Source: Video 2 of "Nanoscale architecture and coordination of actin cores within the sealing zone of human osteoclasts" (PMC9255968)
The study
The authors use high-resolution microscopy to examine how actin structures are arranged, and how they behave over time, in the sealing zone. This is the actin-rich, roughly circular structure that bone-degrading osteoclasts form against bone around the area being resorbed; it contains small actin-rich dots called podosome cores (actin cores).

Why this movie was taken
It is a first live overview of a sealing zone, before smaller regions were imaged at higher resolution. One living human osteoclast, derived from blood monocytes and otherwise untreated, sits on a bovine bone slice. It expresses LifeAct-GFP, a marker of F-actin, shown in blue to cyan (brighter means more signal). Single panel, widefield fluorescence, 60x objective, deconvolved. Images were acquired every 2 s for 30 min; the file holds about 301 distinct frames, so it probably shows about one every 6 s (inferred). Printed clock 00:00 to 30:00 (min:s). Scale bar 10 µm.

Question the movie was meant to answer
How do the sealing zone and its actin cores behave over 30 min, in position and in actin signal?

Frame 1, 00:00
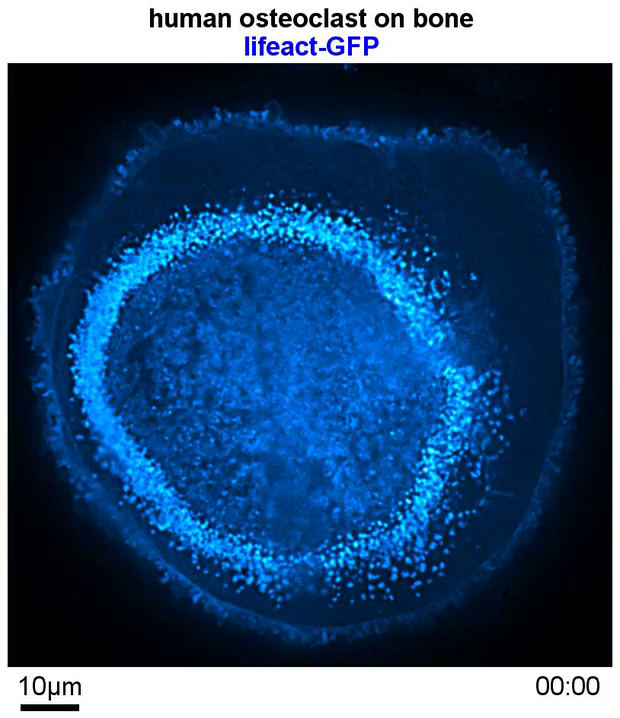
This osteoclast has already polarised for resorption: it has gathered F-actin into one nearly closed sealing zone, about 65-70 µm across in a cell about 95 µm wide. Each LifeAct-bright dot in that band is a podosome core, a column of branched, Arp2/3-nucleated actin. In other work, cores are linked by actomyosin cables and surrounded by integrin αvβ3 adhesions that grip the bone. The sealed membrane inside forms the ruffled border, which releases acid and cathepsin K. The mottled F-actin inside the ring probably includes that membrane, though widefield haze from the cell body may contribute.

The ring is not uniform. Along one flank the cores are packed into a continuous band several µm wide, whereas on the opposite side and below they loosen, and individual cores lie scattered outward. The band nearly breaks at two places, where it is thin and dim. These could be sites of assembly, disassembly or uneven bone; one frame cannot tell. Outside the ring lies an actin-poor lamella, edged by small F-actin-rich protrusions or ruffles.

Cores usually turn over within minutes, so 30 minutes should show whether the ring holds its place while its cores are replaced, and whether their actin fluctuates independently or in neighbouring groups.

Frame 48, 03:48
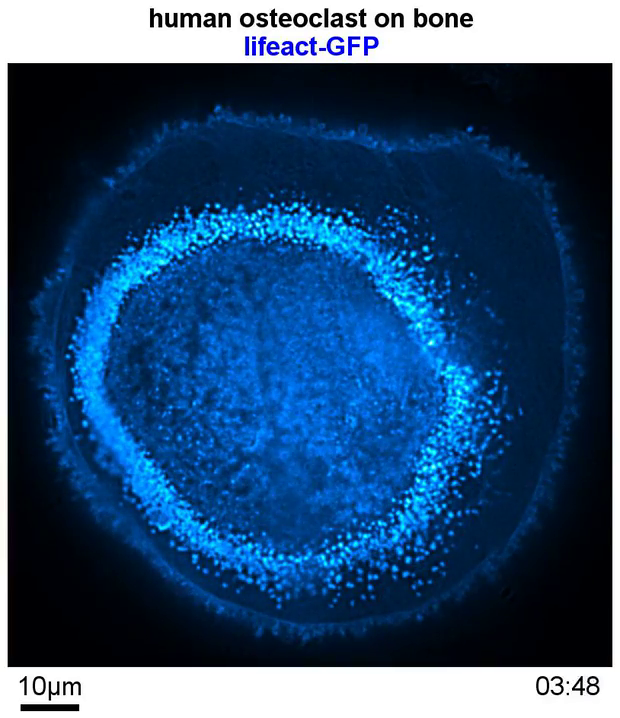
The osteoclast is keeping its sealing zone in place while locally remodelling the actin within it. Over almost 4 min the ring hardly shifts across the bone and the densely packed flank stays dense, so the cell is still holding the same resorption area.

The clearest change is at the two weak points. At the lower one, a thin row of dim cores already bridged the inner edge at 00:00; these now carry about 10% more F-actin. The side gap, about 2 µm at the start, narrows as core signal appears on its flanks. This favours local actin assembly over breakdown, though cores could also have shifted in from either side. Many outer cores keep their places while others appear or fade, consistent with piecemeal turnover.

Inside the ring, the mottled F-actin changes pattern, which suggests a dynamic membrane or cortex over the bone rather than a static imprint. At the free edge, small rounded protrusions with F-actin rims shrink to bright spots within about 30 s (one, about 2 µm across, between roughly 00:25 and 00:55). This sequence resembles blebs regaining a cortex more than ruffles. The cell outline shifts only slightly, so this cell is not migrating appreciably.

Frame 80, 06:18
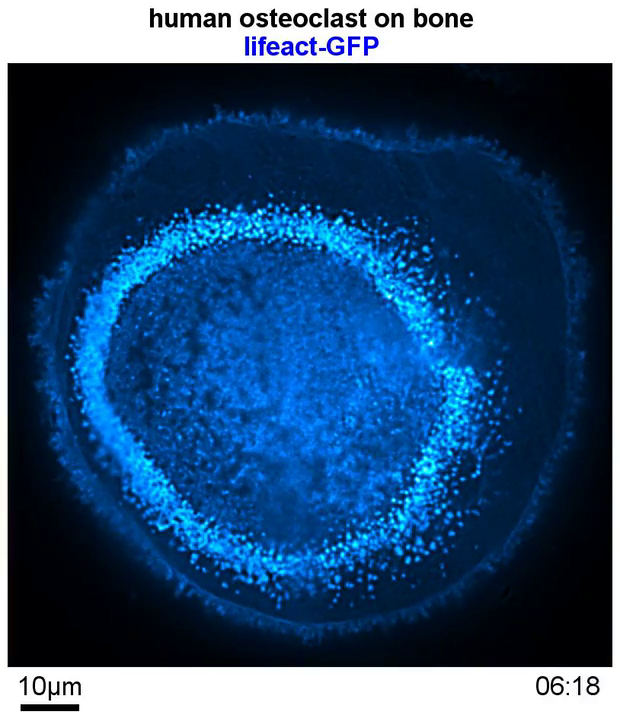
The osteoclast holds its seal on the same patch of bone while F-actin continues to build at the lower weak point. The row of cores there gains a further 12% or so in LifeAct signal and haze spreads around it, so reinforcement of this site has not levelled off. The packed flank stays dense. This fits a cell in sustained resorption, although LifeAct reports F-actin, not acid or protease release.

The side weak point is still a core-poor, hazy break, so the narrowing noted earlier did not go on to closure. The scattered fringe beyond the lower band begins to thin, as outer cores there vanish faster than new ones replace them. Elsewhere along the loose flank, cores differ in brightness and arrangement while the band itself remains, probably because core actin assembles and disassembles locally without net change.

Inside the ring, the F-actin mottling keeps reorganising, and the small peripheral protrusions reshape without displacing the cell.

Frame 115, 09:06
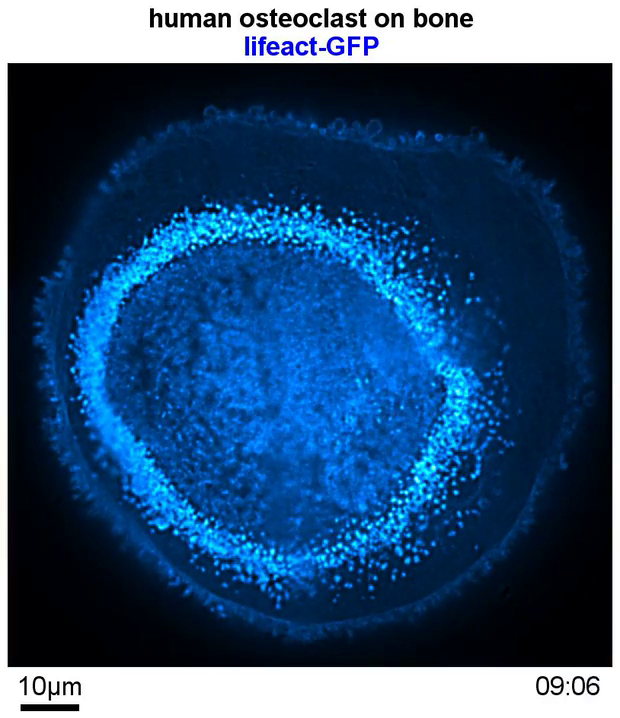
The osteoclast links the two sides of its lower weak point with straight F-actin bundles while keeping the seal on nearly the same bone. By 09:06 fine filaments fan out across this gap from a cluster of cores on one side, overlying the row seen earlier. In other work, networks of actin filaments parallel to the substrate join the podosomes of sealing zones (PMC1779809). These bundles may be similar connections stretched across a stretch with few cores, though LifeAct cannot say whether they bear tension.

The band along the lower and side flank edges inward by a few tenths of a µm from its starting position as outlying cores vanish faster than new ones form. The upper and packed flanks do not shift. At the side weak point, cores at the tip of the lower segment reach slightly inward, toward the opposite end, leaving a still hazy, core-poor break. New core assembly or a small shift of existing cores could explain this.

Inside the ring, a mottled F-actin patch beside the loose flank gradually fills out, probably as the membrane or its cortex reshapes over the bone. At the cell margin, the rounded, F-actin-rimmed protrusions are larger and more numerous than a few minutes ago, as expected of blebs; the cell itself stays put.

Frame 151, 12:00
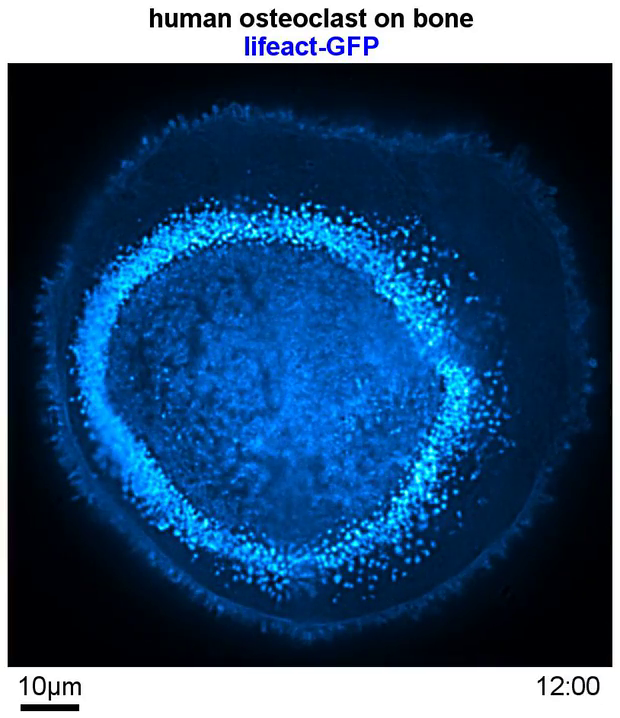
The osteoclast strengthens the filament link across its lower weak point. By 12:00 the fine fan has become a few distinct, straight F-actin bundles, the longest about 4 µm, running from a rosette of cores on one side toward the band on the other. They last for minutes in roughly the same place, so they are more likely structural than passing actin flow. They may carry pull between the two segments, but the movie does not report tension.

The upper and packed flanks keep their positions. The fringe outside the lower band goes on losing cores, about a third of those present at the start, so the outer edge there is being taken apart. At the side weak point, cores border both sides but a hazy, core-poor break remains, so the inward reach noted earlier has not led to closure.

Inside the ring, the F-actin patch beside the loose flank becomes more diffuse, so its earlier filling-out was not sustained growth. A narrow F-actin-poor slit sharpens near the centre by about 10:36 and persists, possibly a membrane fold or a local gap in the cortex. A few bright puncta nearer the side break hold their places, and may be isolated cores or stable actin patches.

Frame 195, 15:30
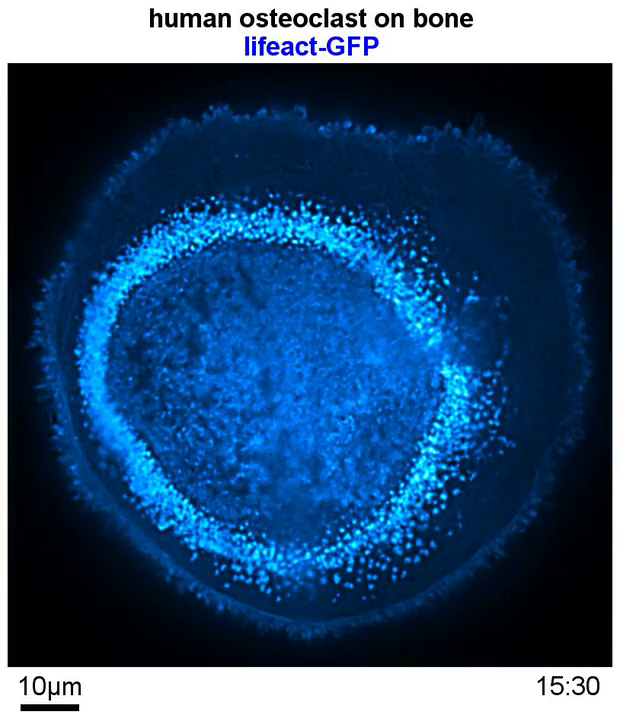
The osteoclast begins to replace the filament bundles across its lower weak point with discrete cores. The straight bundles are still bright at about 14:00, but by 15:30 they have shortened or broken into dots and new cores stand where they ran. The bundles may have guided core assembly, or cores may simply have formed as the two band segments grew together; the movie does not separate these.

The lower and side band has now edged inward by roughly 0.7-1 µm since the start, while individual long-lived cores there do not move inward. The cell therefore appears to shift this part of the seal by adding cores inside and losing them outside, not by dragging the band across bone. Around the side break, by contrast, a few small cores appear in the actin-poor area just outside, along with faint F-actin arcs, perhaps weak new adhesions or a fold. The break itself stays hazy.

Inside, the central slit blurs but keeps its place, while another beneath the upper band, previously broad and faint, sharpens by about 15:00; a bright patch at about 13:00 disperses. Such minutes-long changes suggest a reshaping membrane or cortex, although height changes could contribute. Rounded marginal protrusions are prominent again without cell migration.

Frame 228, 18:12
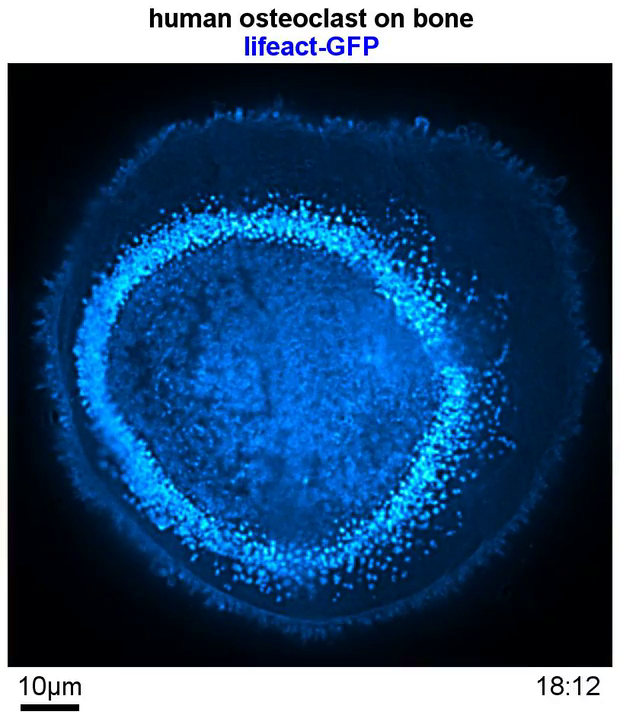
The osteoclast completes the repair of its lower weak point with cores. By about 16:40 the straight filament bundles have gone and several rows of discrete cores occupy the gap; by 18:12 they form a band, still dimmer than its neighbours. A stretch crossed first by a single row and then by filaments is thus becoming ordinary sealing zone.

The side break behaves differently. It stays hazy and core-poor, and the upper segment's tip dims slightly, so the close approach of cores noted earlier has not sealed it. Just outside it, a thin F-actin arc sharpens among small scattered cores, which are more numerous than at the start, so the cell is assembling adhesive actin around this break without closing it.

Inside, the F-actin-poor slit near the centre sharpens again by about 16:48 and lasts to 18:12 at the same place. Together with the surviving slit beneath the upper band, this suggests folds or cortical gaps held at preferred places, perhaps by bone relief, rather than forming randomly. A small F-actin punctum appears by 16:00 and varies in brightness without moving, as an isolated core or endocytic actin patch might. At the margin, a pointed protrusion emerges beside the break without net cell movement.

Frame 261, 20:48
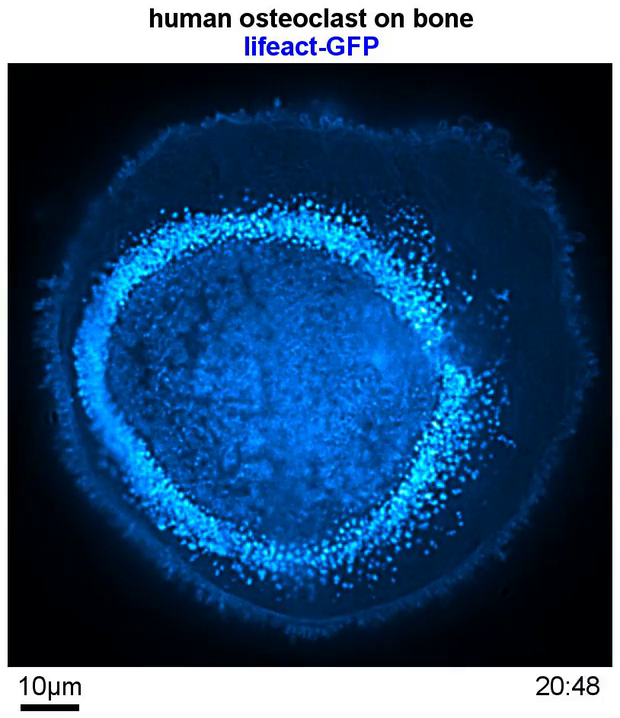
The osteoclast holds its seal on nearly the same bone patch while its free edge blebs repeatedly. The best evidence is along the margin beyond the loosely packed upper flank. A rounded protrusion about 4-5 µm across starts with a barely visible F-actin rim near 19:00, has a bright rim by 19:30, and by 19:54 only a compact bright spot remains there. A fainter one swells nearby by 20:18 and is largely gone by 20:48. This strengthens the bleb reading over curled ruffles: in other cells, pressure lifts membrane off the cortex within 10-30 s, then actin reassembles beneath it and, probably with myosin, pulls it back over 1-2 min (PMC4632591).

The upper and packed flanks do not shift. Along the lower band, cores now lie about 1.3 µm farther inward on average than at the start, still without inward movement of individual cores. Just beyond the upper side flank, a cluster of small cores is filling the fringe, so the belt loses outlying cores on one side and gains them on another. At the side break, cores at the upper segment's tip brighten again and reach closer to the lower segment, yet haze still separates them. The thin F-actin arc outside has mostly faded, so it was transient.

Inside, the central slit blurs again and the small punctum disappears, so it was not a lasting core.

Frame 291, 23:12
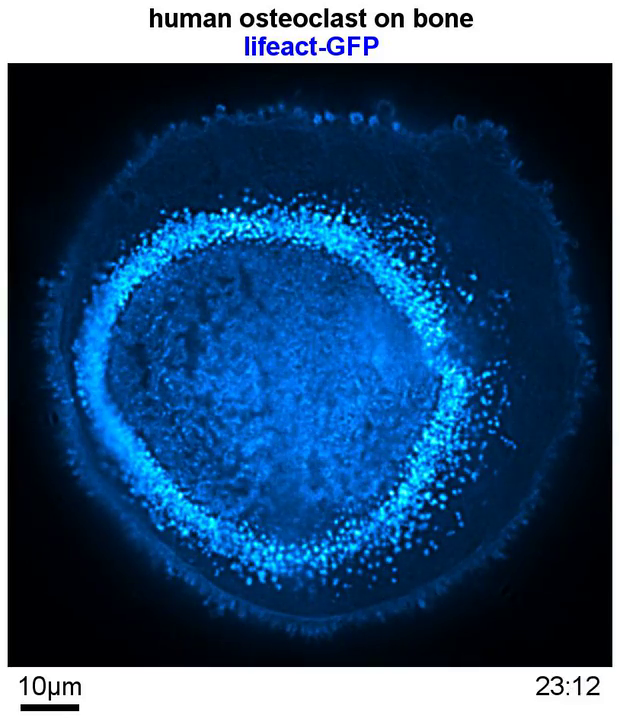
The osteoclast steps up blebbing along its upper free edge while its seal stays anchored. Beyond the upper band, a faint, thin-rimmed protrusion about 4 µm across appears by 21:36. A smaller, brighter F-actin ring occupies about the same site at 22:00, then a compact bright spot at 22:24. Neighbouring protrusions follow a similar course, leaving a row of small rings and spots by 23:12. This order fits retracting blebs regaining an actin cortex that concentrates as they shrink. Myosin probably drives the retraction, but LifeAct cannot show this. The cell edge does not advance, so these blebs are not producing migration.

The inward shift of the lower band has nearly stopped, and the side break remains hazy. Over an interval as long as this one (2.4 min), about 70% of the scattered outer cores still have a core at the same spot, against about 10% expected by chance, while their brightness varies. For this fringe, actin fluctuation in lasting cores is therefore more likely than wholesale replacement.

Inside, an F-actin-poor slit below the upper band stays in place with little change in depth, consistent with a fold or cortical gap anchored locally.

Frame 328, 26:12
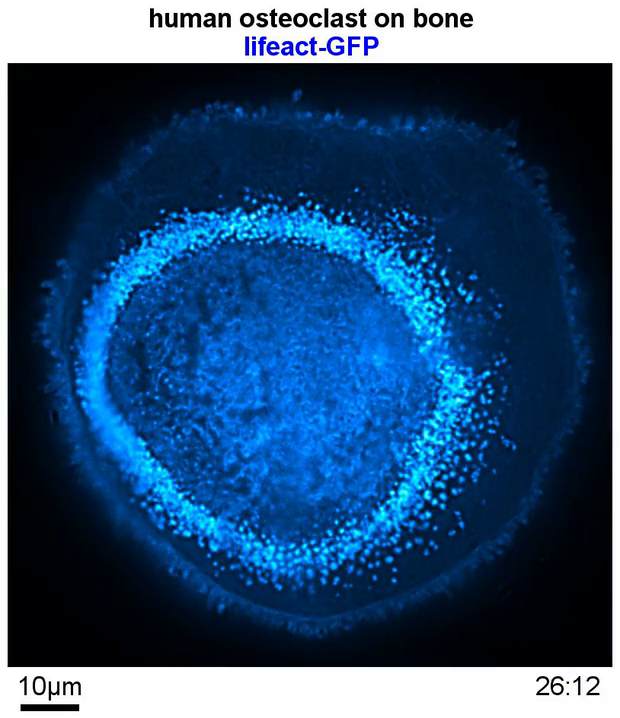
The osteoclast keeps its seal anchored while blebbing shifts from site to site along the free edge. The row of small F-actin rings seen earlier breaks up, and two faint, thin-rimmed protrusions about 4-5 µm across swell nearby at 24:12, then largely collapse by 24:36. By 25:12 new protrusions rise farther along the margin, and several have shrunk to bright spots by 26:12. Separate sites acting within tens of seconds suggest brief, local failures of membrane-cortex attachment, with the cortex rebuilt each time; the edge does not advance.

Within the ring, cores on the loose flank above the side break become slightly fewer and stand out more sharply, while their mean F-actin signal does not fall. This is better explained by uneven actin content among cores than by loss of the band. The fringe beyond the upper flank keeps its cluster of small cores, and more small cores have settled in the once-empty area outside the side break, which itself remains hazy. The packed flank stays continuous, but its individual cores are becoming hard to resolve, probably because this part is leaving the focal plane.

The F-actin-poor slit below the upper band becomes shallower from about 24:36 but stays at the same place.

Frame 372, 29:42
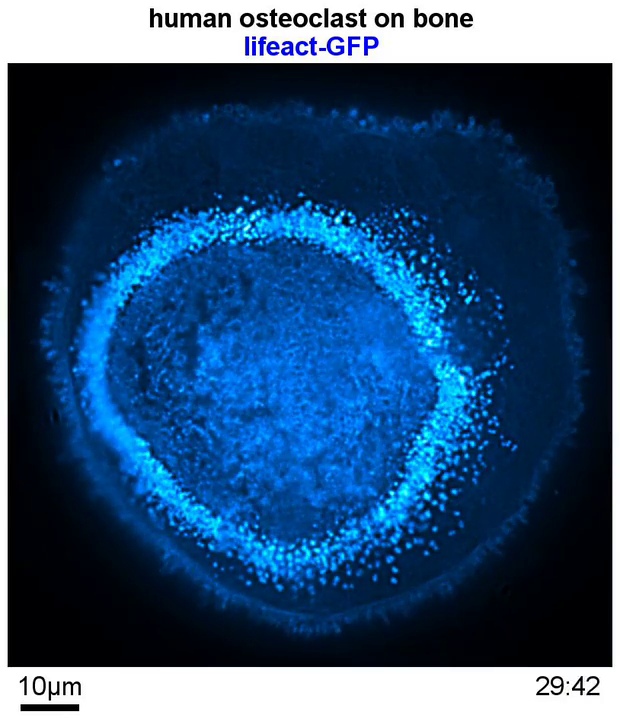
The osteoclast ends the half hour with its band denser beside the side break. Just below the break, F-actin signal rises by about 8% by 29:42 and the cores merge into a nearly continuous patch; on the loose flank above, cores are again more closely spaced. Neighbouring cores changing together suggests shared control of their actin or of tension on connecting filaments, but the patch also looks smoother, so greater height or a focus change could contribute. The packed flank blurs further, its cores barely resolved while its mean signal falls only slightly, which points to focus more than to loss of cores. The side break stays hazy, so the cell never clearly closes it.

Inside the ring, the F-actin-poor slit near the centre has nearly faded by 29:42, while the zone beneath the upper band becomes patchier, as the membrane or its cortex keeps reshaping. Blebs continue along the free edge without advancing it.

Over 30 minutes the upper and packed flanks held their places, whereas the lower and side band moved inward by about 1.3-1.4 µm, and the cell margin beyond it drew in by about 2 µm. Long-lived cores there did not move inward. The seal therefore shifted slowly by gaining cores inside and losing them outside, not by sliding.

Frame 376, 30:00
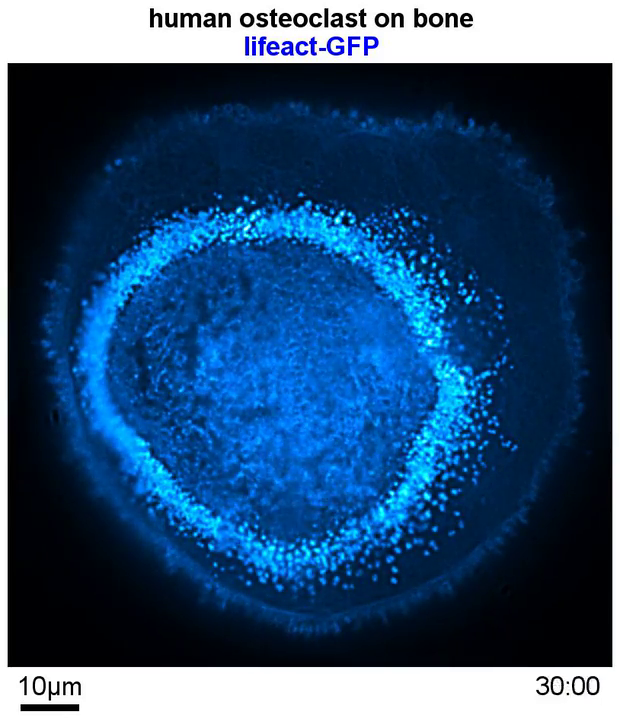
The osteoclast keeps its seal essentially unchanged over these last 18 s. Individual cores can be matched from start to end: bright cores in the upper band, a cluster around a small actin-poor gap at its outer edge, and the scattered fringe all keep their places, with at most slight brightness changes. Cores therefore persist well beyond seconds, and the spacing and intensity changes seen earlier build up over minutes. The side break is still hazy.

The free edge changes faster. Several compact F-actin spots beyond the upper band dim or change shape, as expected if the cortex of retracted blebs disassembles or merges back into the edge, though a small focus change could contribute. The main folds or cortical gaps inside the ring stay put.

The two actin systems thus run on different clocks: adhesion to bone probably stabilises the cores, while the unattached margin is free to bleb within tens of seconds.

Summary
A resorbing osteoclast encloses a patch of bone with a belt of podosome cores; in other work, integrins and actin filaments link these cores to the bone and to one another. Here LifeAct shows one such belt, about 65-70 µm across, staying on nearly the same bone for 30 min. Its upper and packed flanks hold their places. Along the lower and side flank the belt creeps inward by about 1.3-1.4 µm, mostly before 21 min, while the nearby cell margin draws in by about 2 µm. Long-lived cores there do not move inward; cores appear on the inner edge and vanish from the outer fringe, so this part of the belt shifts by replacement. The lower weak point starts with a single dim row of cores, is crossed by straight F-actin bundles (about 09:06-14:00), then fills with rows of cores by 18:12. The side break narrows and loosens but stays hazy, although small cores gather outside it. The enclosed F-actin, probably ruffled-border membrane or cortex, reshapes over minutes, with dark slits that sharpen and blur at fixed sites. The free margin blebs within tens of seconds from the first minute, most strongly at its upper edge after about 22 min, without advancing. The movie does not show acid release, protease release or tightness of the seal.

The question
The movie answers it largely for position and partly for actin signal. The zone neither travels as a whole nor expands, but one side moves inward at about 0.07 µm/min. Cores are stationary: those followed for over 10 min end about 0.3 µm from where they began. After 2.4 min about 70% of core sites are still occupied, and after 10 min 44-49%, against 10-17% by chance; an occupied site need not hold the same core. Core signal rises and falls over about a minute once slower trends are removed. These changes are weakly shared between neighbours 1-3 µm apart (mean correlation 0.07-0.17 across the belt and outer cores, about 0.06 at 1.5-3 µm for outer cores alone) and not beyond about 5 µm, so cores are mostly individual with some local coordination. Overlapping blur may add to this. Exact lifetimes and oscillation periods remain unresolved in the packed flank, which drifts out of focus.

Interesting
1. Part of the belt creeps inward although its cores stand still. Inner assembly with outer disassembly, perhaps coupled to the retracting margin, would explain it. I am confident of the shift but not of its cause. Tracking core births and deaths by super-resolution imaging with an integrin or paxillin marker, with and without myosin inhibition, would test this.

2. The lower weak point is bridged by filaments before cores fill it, whereas the side break persists. The filaments may guide core assembly or hold the two segments together; at the side break, bone relief may lift the membrane or put cores out of focus. I am confident of the order at the lower site, unsure of cause and of sealing. Myosin and vinculin labelling, z-stacks with bone reflectance and a tracer-entry assay would separate these.

3. The free margin blebs repeatedly while the belt hardly moves, suggesting weaker membrane-cortex attachment or local pressure release; phototoxicity is possible. I am fairly confident these are blebs, because faint rims brighten as they shrink. A membrane marker with myosin light chain, myosin inhibition and lower light doses would test it.

